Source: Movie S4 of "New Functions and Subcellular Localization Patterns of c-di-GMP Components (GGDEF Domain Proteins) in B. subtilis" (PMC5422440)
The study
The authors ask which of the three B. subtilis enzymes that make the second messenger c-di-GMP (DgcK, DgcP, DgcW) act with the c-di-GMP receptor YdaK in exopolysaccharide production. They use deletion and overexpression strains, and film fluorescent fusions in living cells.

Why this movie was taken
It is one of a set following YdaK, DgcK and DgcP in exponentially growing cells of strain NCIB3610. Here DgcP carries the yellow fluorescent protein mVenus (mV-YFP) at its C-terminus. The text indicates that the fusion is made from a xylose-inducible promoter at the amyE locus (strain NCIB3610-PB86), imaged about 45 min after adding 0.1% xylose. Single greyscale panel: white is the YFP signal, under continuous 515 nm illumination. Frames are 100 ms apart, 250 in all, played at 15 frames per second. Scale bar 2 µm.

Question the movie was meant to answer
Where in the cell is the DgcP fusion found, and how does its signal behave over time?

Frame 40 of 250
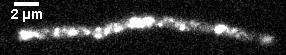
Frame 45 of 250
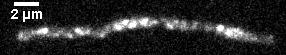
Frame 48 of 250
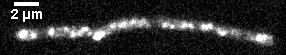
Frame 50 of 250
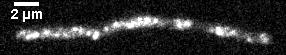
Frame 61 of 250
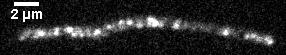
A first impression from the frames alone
DgcP keeps returning to one near-midcell station, possibly earlier than the notes recorded. Frames: a focus sits at nearly the same place on the cell axis in frames 114, 153, 171, 217 and 228, and close to it in 214 and 221. Similar foci already appear near it in frames 40, 43 and 57, before the 9 s start given in the notes. The place lies close to the middle of that cell. Inference: signal that reshuffles within 100–200 ms should not favour one place for many seconds, so a fixed structure probably captures DgcP. A nascent division site, a membrane complex holding a receptor, a flagellar basal body or a small aggregate are all possible. A cyclase at a nascent division site would be unexpected from the background.

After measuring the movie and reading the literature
DgcP keeps revisiting one fixed spot
In one of four Bacillus cells in a chain, an enzyme that otherwise reshuffles every tenth of a second keeps lighting up one tiny fixed spot on a side wall near midcell, most clearly in the last ten to fifteen seconds; whether it is repeatedly caught there or forms a small lasting clump is untested, and nothing shows a division site.

What cannot be tested here comes first: no photobleaching, second colour, receptor mutant or free mVenus is available, so why DgcP returns to this spot is open.

What is seen is firm but narrow. In 1 of 4 cells of the chain, one point on the lower side wall, at 0.54 of the cell length, collects foci 103 times in frames 61-250, against a median of 23 elsewhere. Sliding each frame's pattern at random along the cell gave at most 61, against 100 observed in that test. Odd and even ten-frame blocks pick the same point independently. It shifts by no more than 0.3 px between periods, and the chain does not drift. It is not a hot pixel. All seven frames the first reader listed for the place or close to it have a focus there; his earlier start does not hold up, since the main focus of frame 40 is 6 px away and the point is not brighter than the opposite edge in frames 30-60.

Several measurements limit it. The station leads its cell only in frames 156-250; before that a septal end leads. With strict brightness thresholds another place in the chain is occupied slightly more often. It is therefore one strong fixed site, not the unique one.

A division site is poorly supported: bright field of this chain shows no septum there, the signal sits on one edge, and the other three cells lack it. In the only other DgcP movie, 2 of 3 tested cells have fixed points above the shuffle maximum, neither of them this lateral midcell kind.

The spot keeps 0.96 of its brightness from frames 61-120 to 181-250, while other points halve. But from frame 91 this is no longer unusual, the Video3 site fades with its cell, and the spot does not follow nearby signal better than control points do. Repeated capture is my first choice at 50%; a small clump or slow-bleaching blinking particle stays at 30%.

The source paper already reports arrests of several 100 ms at many membrane sites and suggests a receptor; Figure 5C shows a native-level focus near one place up to 6.4 s. The group's later paper shows that arrest depends on DgrA, with direct binding and pooled maps. What remains new is that, inside one living cell, recurrence is concentrated at a single point. A motor alone fits poorly, with about 25 per cell; a YdaK cluster would fit the number, but DgcP-YdaK binding was not found in what I read.

Decisive test: native-level DgcP-mVenus with labelled DgrA or YdaK, with and without dgrA, bleaching the station to see whether it refills.

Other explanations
1. Small persistent DgcP aggregate, or a blinking or slow-bleaching particle, about 30%. For: overproduced fusion, on-off signal, little fading, no measured link to neighbours. Against: dark for up to 5 frames even at a loose threshold, and not enriched in frames 30-60; neither is decisive.
2. Flagellar motor carrying DgrA, about 8%. For: basal bodies are stationary; DgcP binds DgrA. Against: about 25 per cell in a grid, so one dominant site is not expected.
3. Nascent division site, about 5%. For: fraction 0.54. Against: no septum there in bright field of this chain, one edge only (0.75 against 0.17 on the other), no clear local constriction, absent in the other three cells. An early Z-ring without constriction cannot be excluded without a marker.
4. Preferred territory from cell geometry or slow pool drift, about 5%. For: the station leads cell 3 only in the second half. Against: same point from odd and even blocks, sub-pixel fixity, and block shuffles.
5. Chance, hot pixel or drift, under 2%.

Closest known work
Nearest: PMC7064775 (opened in passages and two long sections), same group, native DgcP-mVenus single-molecule tracking: membrane-proximal foci in pooled heat maps, static fraction 65% falling to 31% and dwell 48 to 30 ms without dgrA, direct binding to DgrA, and TIRF foci of this same xylose strain. Same: DgcP stops at the membrane through a receptor. Differs: pooling many cells cannot show one site revisited in one cell. I did not see its heat-map images.
PMC5422440 (opened): source; brief arrests at many sites, no single revisited site.
PMC12153297 (opened in passages): stationary FliM basal bodies, about 25 per cell; not DgcP.
PMC7033161 (search abstract only): Pseudomonas DgcP binds polar FimV; other organism.
PMC4992967 (search abstract only): E. coli cyclase YfiN goes to the division site under stress; other protein and organism.
Left as new: the within-cell count showing that recurrence is concentrated at one fixed lateral point, in one cell.

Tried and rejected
Hot pixel, drift, repeated frames: rejected. Ring or band: not seen, one edge only. Same station in frame 40: not supported. Most occupied place of the chain: true for the all-foci count, false with strict brightness thresholds, so dropped. Flat brightness as strong evidence of exchange: weakened by the 91-120 window and by Video3 fading. Feeding by neighbouring signal: lag -1 value 0.26 against 0.13 +/- 0.09, with the same shape at control x 164, so not claimed. Station in all four cells: cell 1 is within the shuffle range; cell 2's best site is at a septal end and does not beat the 10-frame-block maximum (60 against 61); cell 4's (72 against 66) lies next to a septum. High scores on scale-bar text in Videos 1 and 2 are overlay and ignored.

